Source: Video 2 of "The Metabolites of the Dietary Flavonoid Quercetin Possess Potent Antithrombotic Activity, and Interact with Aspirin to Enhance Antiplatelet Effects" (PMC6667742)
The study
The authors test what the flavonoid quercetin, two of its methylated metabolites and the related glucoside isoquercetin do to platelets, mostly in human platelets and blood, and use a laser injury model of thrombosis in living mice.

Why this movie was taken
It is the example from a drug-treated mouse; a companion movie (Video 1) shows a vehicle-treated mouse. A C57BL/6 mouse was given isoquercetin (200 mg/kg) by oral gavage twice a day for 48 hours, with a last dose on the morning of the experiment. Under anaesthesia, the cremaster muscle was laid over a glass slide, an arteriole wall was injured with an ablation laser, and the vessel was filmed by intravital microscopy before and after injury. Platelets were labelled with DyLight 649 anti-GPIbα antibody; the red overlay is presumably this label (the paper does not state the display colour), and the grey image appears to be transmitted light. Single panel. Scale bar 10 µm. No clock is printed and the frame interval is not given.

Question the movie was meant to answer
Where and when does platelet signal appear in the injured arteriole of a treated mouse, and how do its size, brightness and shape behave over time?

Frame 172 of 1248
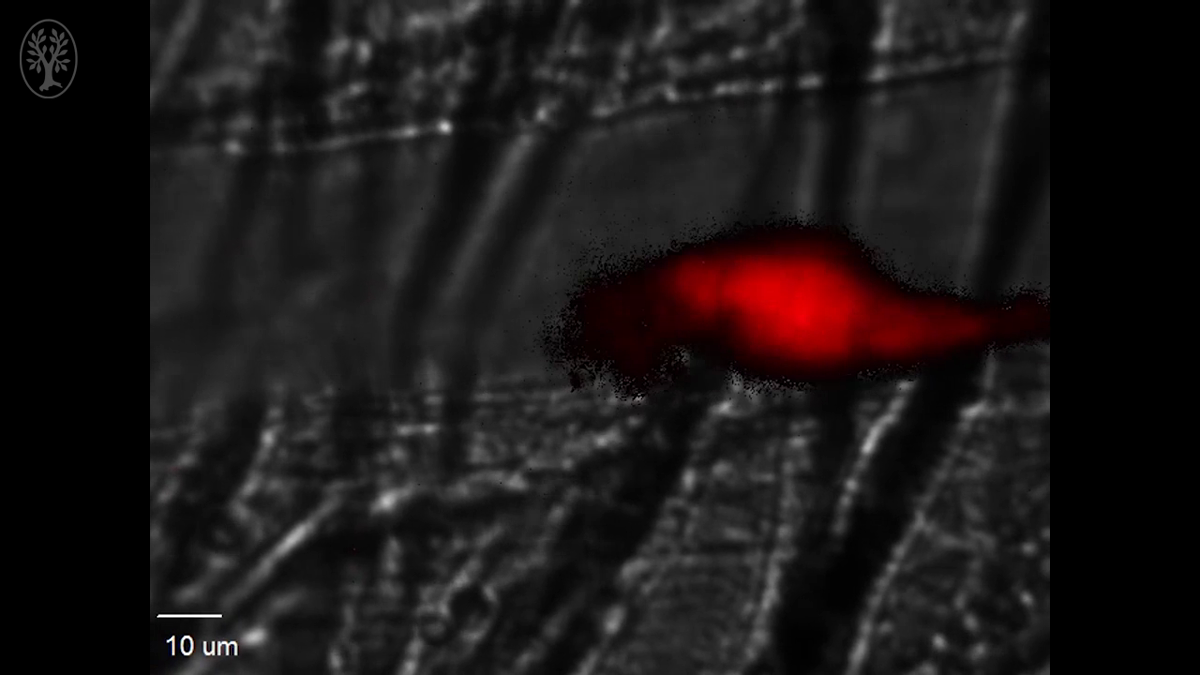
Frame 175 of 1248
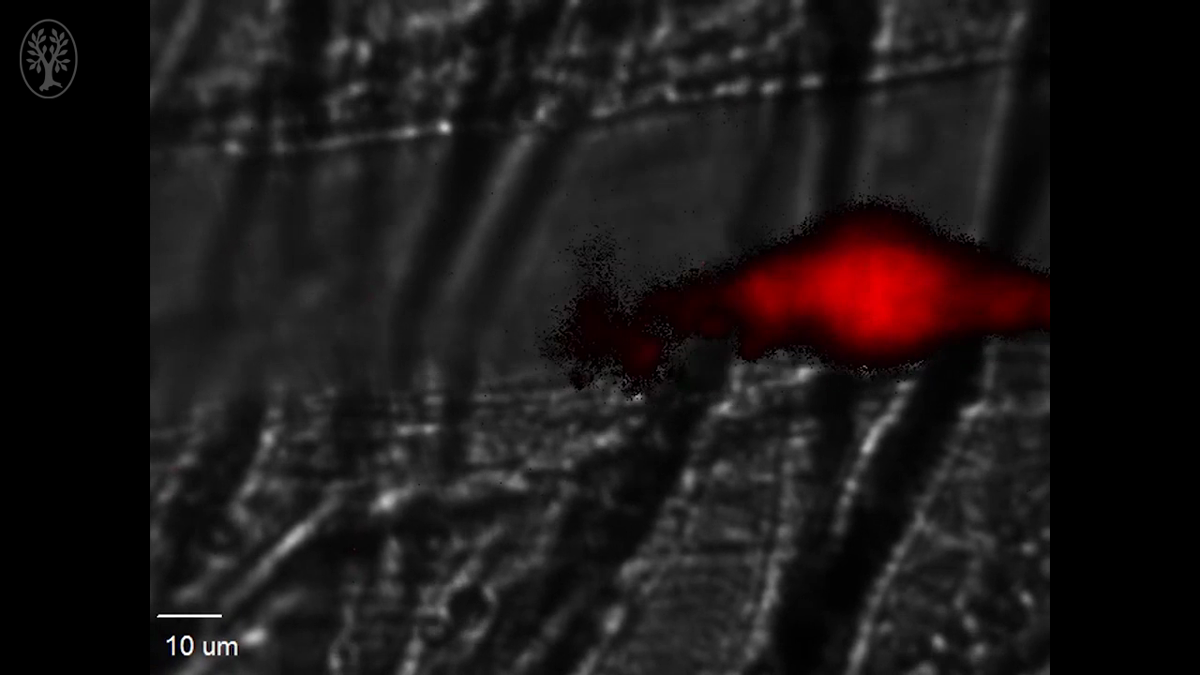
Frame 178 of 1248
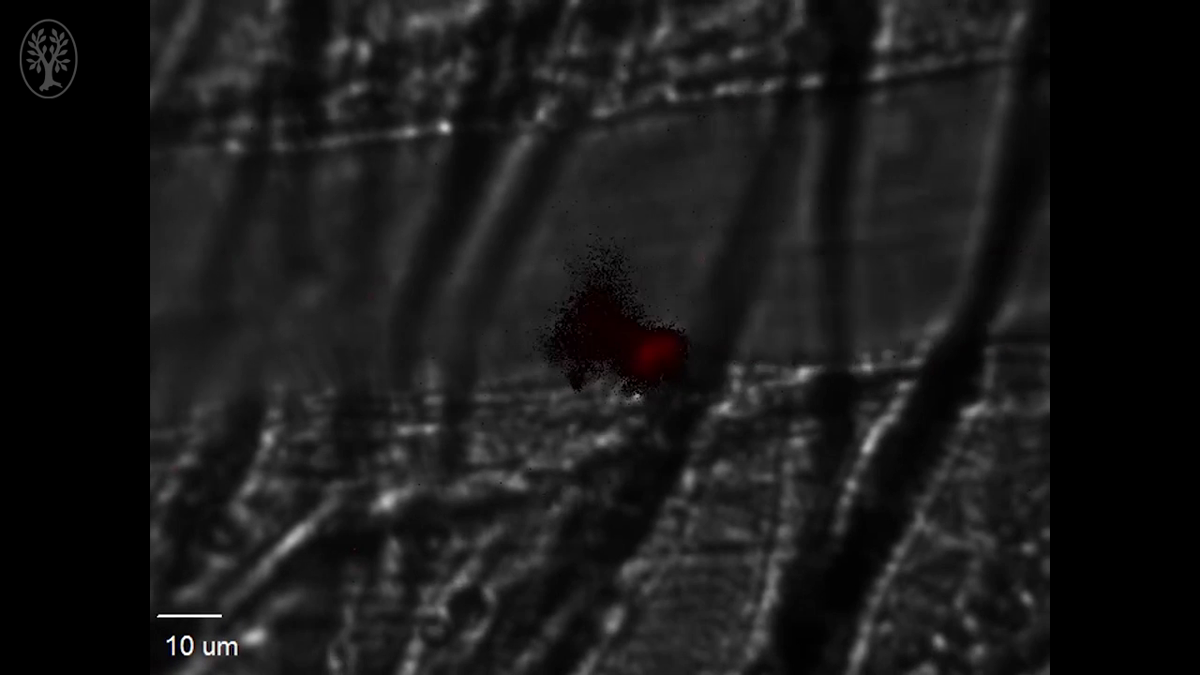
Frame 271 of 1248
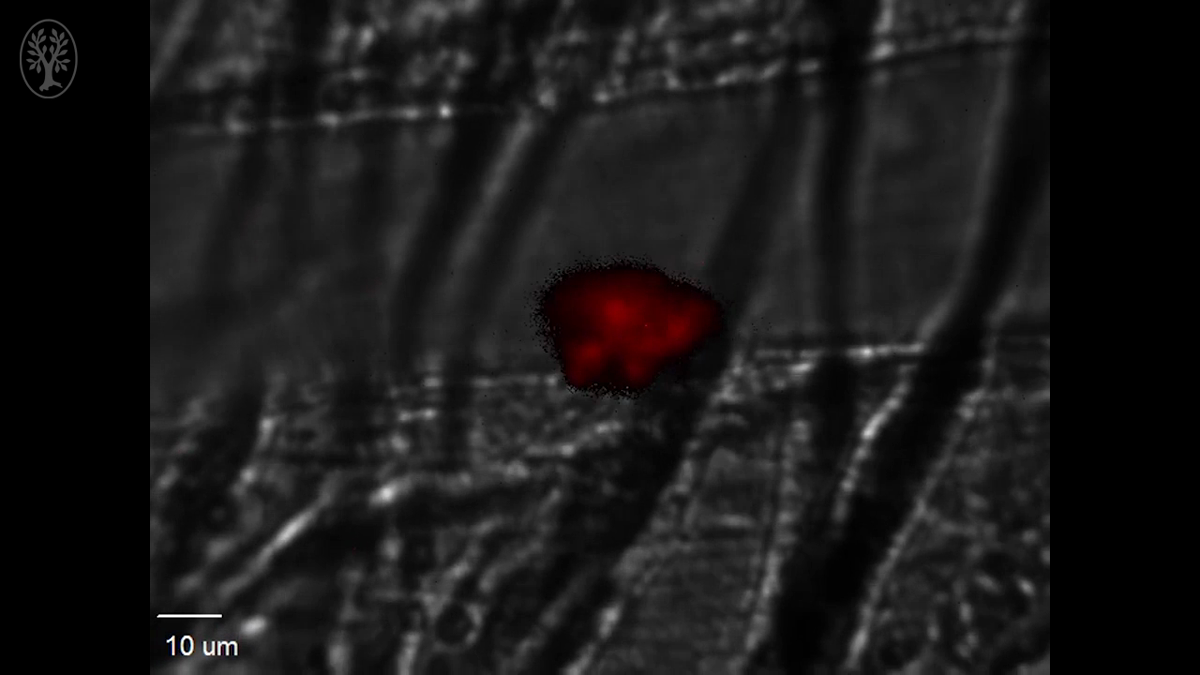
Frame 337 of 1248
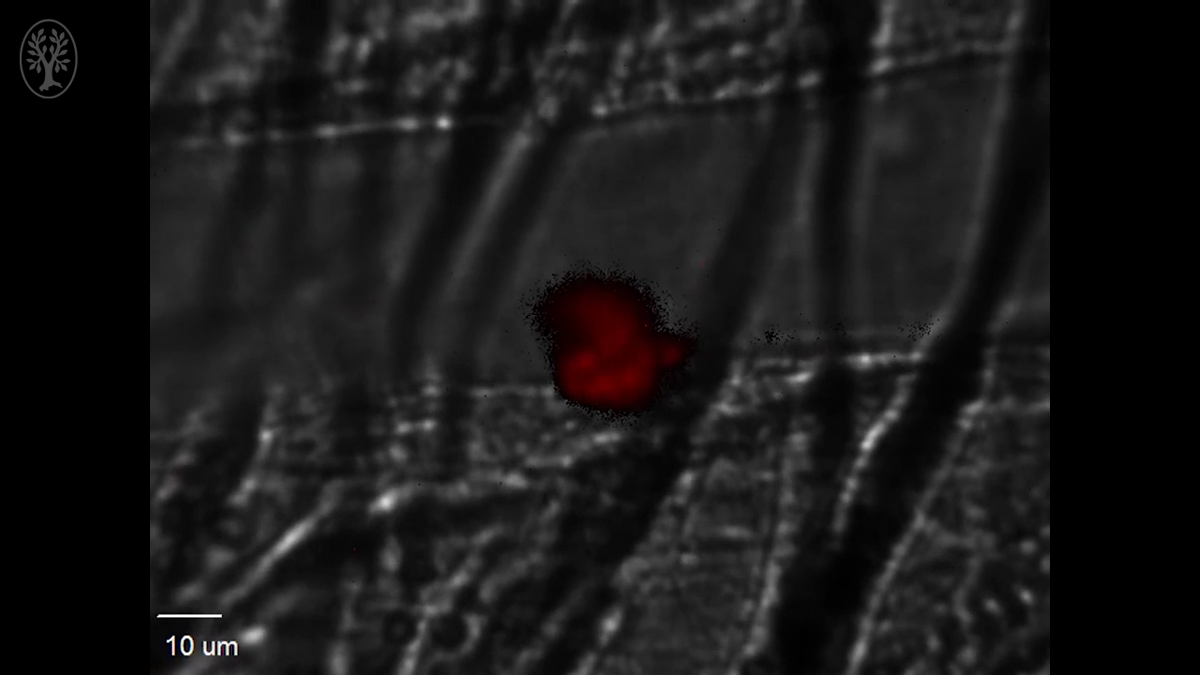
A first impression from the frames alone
Sliding and a thinning dim neck precede abrupt breaks, so embolisation may be predictable. Seen: before the first break (172-175) the dense region moves downstream while the upstream part dims to a neck. The sequence recurs at smaller scale: between 499 and 534 the bright centre moves downstream, the upstream luminal part dims and a cleft opens, before the sudden losses reported at 541-544 and 565-568. Inference: platelets slip past one another and load a weak plane until it fails. Two or three events in one vessel suggest a shared failure mode but do not establish it.

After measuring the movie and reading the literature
Clots slide before big pieces break off
In one treated and one untreated mouse, the bright part of a platelet clot moved downstream before all four of the largest losses, but most such movements led to no break and a steadily thinning neck was seen before only one.

After laser injury a platelet clot grows into the arteriole and pieces leave with the flow. The proposal was that the luminal lobe slides downstream and thins to a dim neck before it breaks, making breaks predictable. The tests went against the second half. A steadily deepening neck preceded 1 of the 4 losses of 30% or more, and most downstream movements ended without a break.

The sliding itself is seen. A downstream advance preceded 4 of 4 such losses, three in the treated mouse and one in the vehicle mouse. Before the first break the bright centre moved from x=754 to 876 px, the last 78 px step carrying its texture at unchanged brightness. The part behind it dimmed, but a true valley appears only in the final sample, when the break may already have begun. In the vehicle movie the centre slid about 100 px at near-constant brightness before a 72% loss, again without a steady neck. The behaviour is thus not confined to the treated mouse.

The second break fits poorly. The lobe was still gaining signal, and the cut left a bright stump beyond the visible cleft. A dip near the cut was shallow and did not deepen. Growth at the tip may explain half of the case.

The stump's loss at 565-568 is the one clean example: neck ratio 0.94 to 0.57 over five samples, lobe moving, signal flat at the end.

Other results also count against a general rule. Two of six losses of 15% or more had no advance, and only 2 of 30 smaller losses followed one. Advances above 12 px were followed by a loss within five samples in 2 of 5 episodes (treated) and 1 of 4 (vehicle). Neck ratios below 0.8 were followed by a loss in 2 of 5 and 2 of 2, but the vehicle episodes last too long to time a break. With one movie per mouse and every third frame, no rate or lead time can be generalised.

Platelet slip, a loaded weak plane and the drug's role are untested. The source paper reports unstable, embolising thrombi but not this sequence, in the text read or Fig. 5; the supplement has no in vivo data. PMC10771506 already separates slow stretching from abrupt embolisation in this injury model and shows that each can occur without much of the other. What remains new is one well-resolved neck course.

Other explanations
1. Platelets join downstream and leave upstream, without sliding (the stated refuter). Brightening at 160-172 (ratios 1.08-1.15) and rising total before break 2 support it. Against it as the whole story: constant-brightness texture transport in the control at 229-244 and in the last step of break 1, and the flat lobe sum with deepening neck at 559-565. About 15% as the main cause overall, about 50% for break 2.

2. Drift, focus or display artefact. Against: x drift under 10 px, base signal kept through breaks 2 and 3, no repeated frames. About 2%. Focus was not measured directly.

3. A drug-specific failure mode. Against: sliding before a large break occurs in the vehicle movie. About 3%; with one movie per arm a difference in rate cannot be tested.

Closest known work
Nearest: PMC10771506 (opened), laser injury of cremaster arterioles, one wild-type and one diYF mouse. Same: stretching/deformation on a slower time scale than embolisation, which is a discrete rapid change; it cites earlier work (not opened) using clot geometry to find a yield point where large deformation and fragmentation start. Differs: no neck or lead time described in the passages read; its wild-type clot deformed without necessarily embolising and its diYF clot embolised with minimal aspect-ratio change. Left as new here: only the sample-by-sample neck course of one break (565-568) and the advance/loss counts.

PMC5576334 (opened): diYF carotid thrombi are loosely packed and wash away; no pre-break shape change in passages read.

PMC5405776 (opened): laser injury with RXR ligand; nothing on embolisation in passages returned.

PMC6899896 (not opened; abstract only): increased embolisation in Bambi-deficient mice.

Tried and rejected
Neck as a general precursor (valley test, a check: steady before 1 of 4 large losses). Advance as predictor (several thresholds and horizons). 'Every break follows sliding' (4 of 6 losses of 15% or more; 2 of 30 losses of 5-15%). The visible cleft as break plane for break 2; my earlier statement that no dip lay at the cut was too strong, as a check finds a 12% dip there. Drift as cause. Fixed-position base reading in a check (spoiled by y drift; not used). Drug specificity. Thresholds were chosen after seeing the movies.

